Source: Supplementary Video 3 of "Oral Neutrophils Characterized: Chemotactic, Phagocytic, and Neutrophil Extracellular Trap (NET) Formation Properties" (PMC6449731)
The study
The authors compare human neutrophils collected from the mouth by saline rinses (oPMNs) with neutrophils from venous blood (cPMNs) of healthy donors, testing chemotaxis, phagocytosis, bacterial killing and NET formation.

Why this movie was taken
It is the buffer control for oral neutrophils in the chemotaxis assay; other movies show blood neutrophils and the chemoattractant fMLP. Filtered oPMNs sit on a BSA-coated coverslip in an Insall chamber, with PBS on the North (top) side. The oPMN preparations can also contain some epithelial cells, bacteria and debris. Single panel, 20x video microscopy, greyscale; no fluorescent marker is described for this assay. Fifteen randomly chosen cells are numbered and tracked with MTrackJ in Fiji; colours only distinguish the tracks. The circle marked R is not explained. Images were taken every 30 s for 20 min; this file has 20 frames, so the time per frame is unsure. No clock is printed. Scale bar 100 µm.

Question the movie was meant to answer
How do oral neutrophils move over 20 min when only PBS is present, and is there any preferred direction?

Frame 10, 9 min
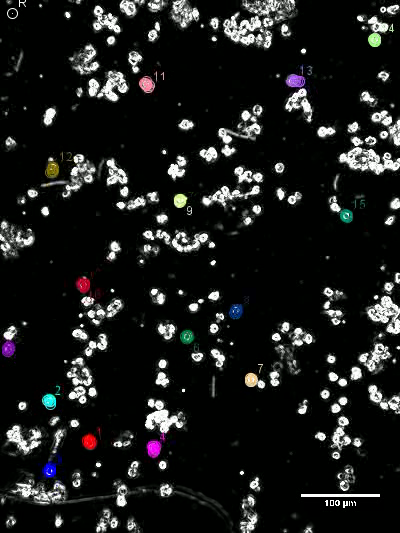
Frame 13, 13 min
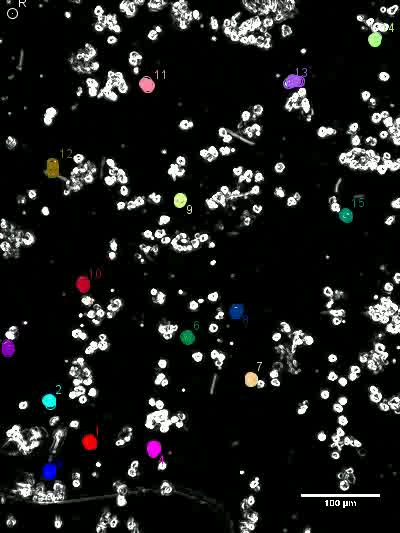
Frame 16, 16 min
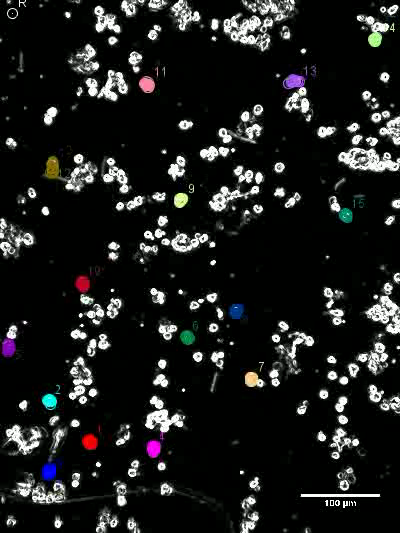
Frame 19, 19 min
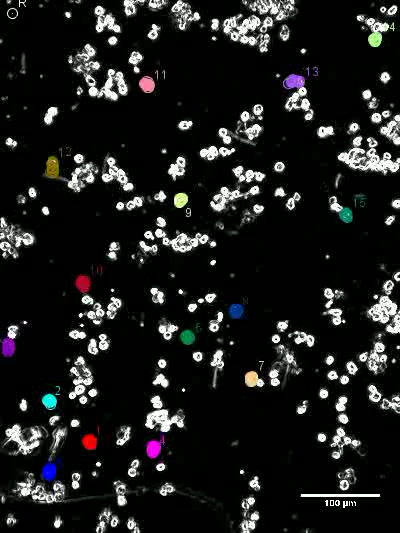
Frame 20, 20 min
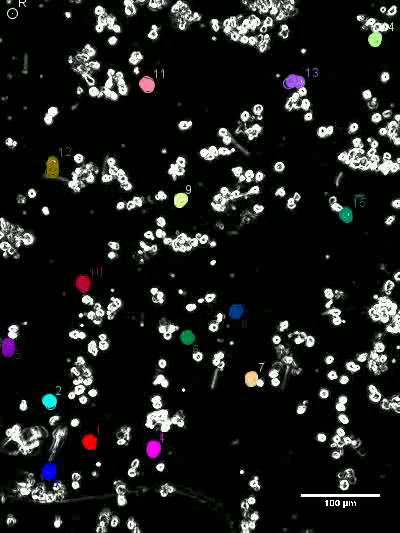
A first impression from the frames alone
An untracked oral neutrophil extends out of a clump along a faint strand, releases and rounds up in granular material. Seen: a process leaves the clump at about 11-13 min, thickens by 16 min into a body drawn out between clump and granular patch, detaches by about 17 min and is compact about 20 µm away by 18 min. Known: protrusion, rear release and rounding is the order of a neutrophil crawling step. Inference: a minority of oral neutrophils may keep working motility machinery but use it only along a physical guide such as mucus, DNA or debris. The fifteen tracked cells miss this. Elastic recoil of a sticky strand is the main alternative.

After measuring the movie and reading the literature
One mouth neutrophil crawls out of a clump
In the buffer-only movie of mouth neutrophils, one untracked cell slowly stretches out of a clump beside a faint strand, lets go and gathers itself about 20-25 µm away, but a few other untracked cells move with no strand in view, so this looks like ordinary slow crawling that does not need a guide.

No actin label, fixed control or DNA dye exists for this movie, so the mechanism is untested; what follows separates what is seen from what is inferred. The event itself is real: one cell, one time. From frame 11 a bright process grows out of a clump next to a granular patch; its front advances about 13 µm over frames 11-16, roughly 2.5 µm per frame. At frame 17 it separates, drawn out to about 19 x 7 µm, and by frame 18 it is compact, though still irregular later. It is the size of one solitary cell, and clump area falls as the body appears. Drift is below half a pixel.

Front first and rear later is the order of a crawling step; a single recoil should move the front in one jump. The quick rear release fits either. I put active crawling at about 70%.

The claim that such cells move only along a guide is not supported. A faint strand lies on the path in frames 1-9 and a similar one emerges beyond the patch from frame 16. But of six other active sites in this movie, five show no strand beside the cell, and the sixth leaves its cluster by about 20 µm with no strand beforehand, a faint crescent being left behind. In the fMLP oral movie, three of four sites show none, including one clump exit and one entry. These sites were chosen for activity and judged by eye, and several moved only a few µm. They show that a guide is not required in some cells, not that this cell ignored its strand. An isolated rod also shifts with no cell touching it.

Movement of this size is uncommon: only 1 of 37 isolated blobs here and 1 of 29 in Video 4 moved more than 10 µm. My earlier looser counts, 21 of 192 and 12 of 191, were probably inflated by identity switches in clumps.

The source paper already reports minimal random movement in PBS, tracks up to roughly 25 µm (Fig. 1C), a mean speed of 0.63 µm/min and living, active cells. Its Fig. 4B shows rods and granular clusters in the oral sample, and Fig. 7B shows NET strands without stimulus, so strand and patch have ordinary candidates. A later study saw no movement of oral neutrophils in collagen, a modest contrast under other conditions. My limited searches found no report of oral neutrophils using strands.

Conclusion: a correctly seen single example of slow crawling by an oral leukocyte beside a strand of unknown role. Low interest.

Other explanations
(1) Elastic recoil or pull by a sticky strand, about 14%. For: strand on the path; rear moves 9 px within about two frames of release; the paper's Fig. 7B shows unstimulated oral cells with long NET strands. Against: the front advances in steps over frames 11-16 while attached, not in one jump. (2) Spreading along, or capture and carrying of, a filament (bacterial rod or debris), about 12%; overlaps with crawling. For: the paper's Fig. 4B shows rods and granular clusters among oral cells, matching the strand and patch by eye; a strand of similar look appears ahead of the cell; a rod near cell 12 ends up against clump cells. Against: an isolated rod near (211,400) turns and shifts some 15 px with no cell touching it (by eye); the two strands may be different objects. (3) Focus change, about 4%. For: saturated fraction rises 0.021 to 0.025. Against: directed extension, release and loss of clump area. (4) Drift, bulk flow or codec artefact: excluded as main cause by registration and unmoved neighbours.

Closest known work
Nearest: PMC6449731 (opened in passages), the source: same cells, minimal random movement in PBS, some motile oral cells. Left as new: only one described clump exit beside a strand. PMC13757336 (opened in passages): oral neutrophils 'neither migrated into the gel nor moved' in collagen; differs because one cell here relocates about 26 µm on coated glass, and a few others move. Not opened, openings of abstracts only: PMC5662575 (contact guidance acts through single protrusions along fibres), PMC5614560 (neutrophil-like HL-60 protrusions in collagen), PMC11410268 (macrophage engulfment of filamentous E. coli).

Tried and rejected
Automatic blob linking gave 21 of 192 complete tracks above 10 µm in the main movie and 12 of 191 in Video 4; rejected as a motile fraction because clumps cause identity switches and it missed this event. A strict version on isolated blobs gave 1 of 37 and 1 of 29, so the first counts were probably inflated; the strict one leaves out clumped cells and brief contacts, so it may undercount. An activity map ranked the event's clump (296,336) tenth in the main movie; some top sites were rods or edge material. The 'event' percentile printed for Video 4 is just the same coordinates. The idea that the cell physically pulled the strand was dropped because a free rod also shifts. Bright-area conservation is not strict proof, since regional bright area rises.

